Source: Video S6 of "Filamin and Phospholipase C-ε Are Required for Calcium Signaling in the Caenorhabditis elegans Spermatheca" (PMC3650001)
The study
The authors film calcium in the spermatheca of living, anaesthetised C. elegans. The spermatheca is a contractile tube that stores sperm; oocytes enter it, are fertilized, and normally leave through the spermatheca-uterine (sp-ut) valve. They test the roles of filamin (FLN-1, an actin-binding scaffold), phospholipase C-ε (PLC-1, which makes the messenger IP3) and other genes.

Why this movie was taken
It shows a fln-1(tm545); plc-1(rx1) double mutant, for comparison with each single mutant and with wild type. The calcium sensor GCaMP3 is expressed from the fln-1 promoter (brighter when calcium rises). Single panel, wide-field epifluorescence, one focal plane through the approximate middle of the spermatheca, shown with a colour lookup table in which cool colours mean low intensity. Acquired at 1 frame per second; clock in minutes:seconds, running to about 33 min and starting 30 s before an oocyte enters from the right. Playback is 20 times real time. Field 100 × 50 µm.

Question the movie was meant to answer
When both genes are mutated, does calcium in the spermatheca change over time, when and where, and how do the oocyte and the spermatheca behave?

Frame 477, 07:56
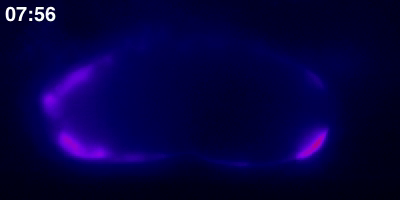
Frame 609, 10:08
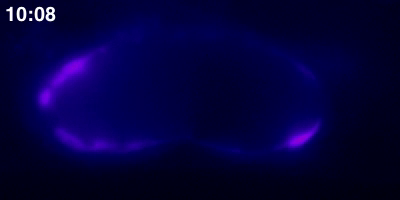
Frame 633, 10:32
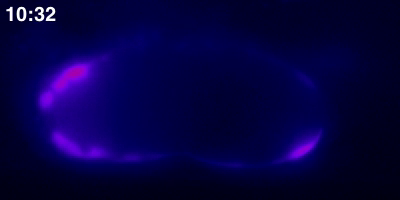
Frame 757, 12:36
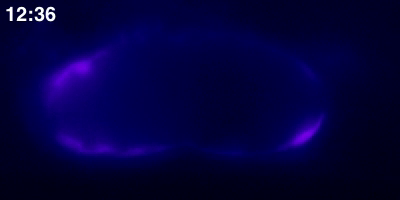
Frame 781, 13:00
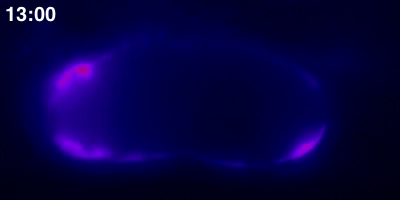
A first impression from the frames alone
A fast calcium oscillator runs for about 12 minutes without PLC-1, as if losing filamin uncovers a second calcium source. Seen: over twenty mostly paired GCaMP3 transients between 07:56 and 19:40, each about 10 to 15 s wide and typically some 30 s apart, with outlines that barely move. From the study's other movies (one animal each, per my notes): the plc-1 single mutant has a quiet bag, whereas fln-1 oscillates late, about every 28 s. The double mutant therefore resembles fln-1 here, although the main expected IP3 producer is missing. Inference: filamin may normally restrain a PLC-1-independent route, such as another phospholipase C, stretch-gated influx, or ER release triggered by calcium itself. Overstretch of a weakened wall during retention is an alternative.

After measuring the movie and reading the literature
Calcium bursts persist without PLC-1 and filamin
In the one filmed worm lacking both filamin and the enzyme PLC-1, the valve end of the sperm-storage sac gave about twenty irregular calcium flashes over 12 minutes; the paper plots them although its text says such animals make none, and whether losing filamin caused them is untested.

What cannot be tested comes first: only one double-mutant movie exists here, and nothing in it identifies the calcium source or shows that filamin loss caused the signal.

What is seen is firm. In that animal the valve-side walls brighten 19 (upper) and 20 (lower) times between 07:56 and 19:40, by about half of baseline typically and nearly threefold at 18:48, mostly for 8 to 15 s. The region is nearly flat before and after. The far wall, oocyte and background do not follow, and a box large enough to ignore small movements still gives 18 to 19 peaks. The lower wall leads by about 2 s.

It is not a regular oscillator. Gaps range from 16 to 72 s with no preferred period, while the same test finds a clear 28 s rhythm in late fln-1. It is also weaker: whole-field F/F0 reaches 1.7 against 3.4. The likeness to fln-1 holds only for fln-1's irregular 8 to 20 min phase.

The paper disagrees with itself. Its text says double mutants (n=3) fail to produce any transients, yet Figure 4C and its kymograph plot these peaks and the video legend mentions 'few spontaneous bursts'. That PLC-1 supplies most of the delayed signal survives; 'none' does not.

Does filamin loss uncover a second source? For: the same detector finds 0 events in the plc-1 mutant's proximal bag walls and neck from 8 to 20 min, and recovers 19 when the double's train is added to those traces, though only about half at 0.3 size. Against: plc-1 alone is not silent. With filamin intact it shows 3 distal bag transients between 4 and 6 min and its sp-ut valve brightens to saturation from 19:40. So calcium events without PLC-1 do not need filamin loss; what differs is place, time and number, in one animal per genotype. Geometry is confounded too: the neck is compact in plc-1 and distended in the double.

A later paper calls rx1 null and reports baseline bag calcium in plc-1 nulls, which supports PLC-1 independence here and keeps the filamin reading alive without testing it. I put residual release in a retained, distended sac at 55% and uncovering by filamin loss at 17%.

Next: plot all three double mutants by region, compare plc-1 animals matched for valve-side stretch, restore fln-1 in the double, then reduce itr-1, other phospholipases C or influx channels.

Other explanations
1. Filamin loss uncovers a PLC-1-independent source (about 17%). For: 18 to 20 events in the double against 0 in plc-1 proximal bag and neck, 8 to 20 min. Against: one animal each; plc-1 alone is not silent; geometry is confounded (neck compact in plc-1, distended in the double).
2. Overstretch of weakened valve-side wall (about 20%; could underlie rival 1). For: that distension. Against: it is present by about 1 min, firing starts at 8 min. Stretch was not measured or varied.
3. Photodamage or anaesthetic stress (about 4%): not excluded; firing stops at 20 min, which argues against cumulative damage.
4. Residual rx1 activity (under 5%): allele called null; not tested here.
5. Motion, focus, lamp or colour scale (under 2%): checks.

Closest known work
Nearest: PMC3650001 (opened), the same movie, plotted and captioned; left over is the peak count, the lack of periodicity, the confinement to the valve-side cup, and the mismatch between text and figure. PMC7444582 (opened): plc-1(rx1), called null, 7 of 7 trapped, bag signal at baseline, and plc-1 loss abolishes GSA-1(GF) and kin-2(RNAi) pulses; no filamin double mutant in the passages read; its supplementary traces could not be viewed. PMC7340503 (opened in part): calcium not dramatically changed in pezo-1 mutants; not this genotype. PMC2274882, PMC11518831 (abstracts only): epidermal PLC-1; spermathecal tension. PMC3875652 was unavailable. Seven searches; no paper found that reports these bursts as PLC-1-independent signalling.

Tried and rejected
Flicker or display scaling; wall sliding through a fixed box; saturation; regular oscillator; general likeness to fln-1 (only its irregular 8 to 20 min phase compares; late rhythm is larger, regular and bag-wide). My earlier wording that plc-1 'valve-side cells are silent' is withdrawn: its bag walls and neck are, but its sp-ut valve brightens to saturation from 19:40 and stays bright, and boxes on the valve give 11 to 17 threshold crossings at 8 to 20 min. Most are small (0.13 to 0.24); at 18:32, 19:08 and 19:32 haze brightens around the valve (frames 1113, 1149, 1173), so movement or out-of-focus light is likely but valve calcium is not excluded. A block scan of plc-1 was dominated by edge motion and not used. The plc-1 rise at 6:48 is a focus change (frame 409). Injected events at 0.3 size are only half recovered, so weak plc-1 events could be missed. Spikes of 4 to 5 s in the main tip and right-wall traces after 20 min coincide with image movement; slower steps there were not counted.

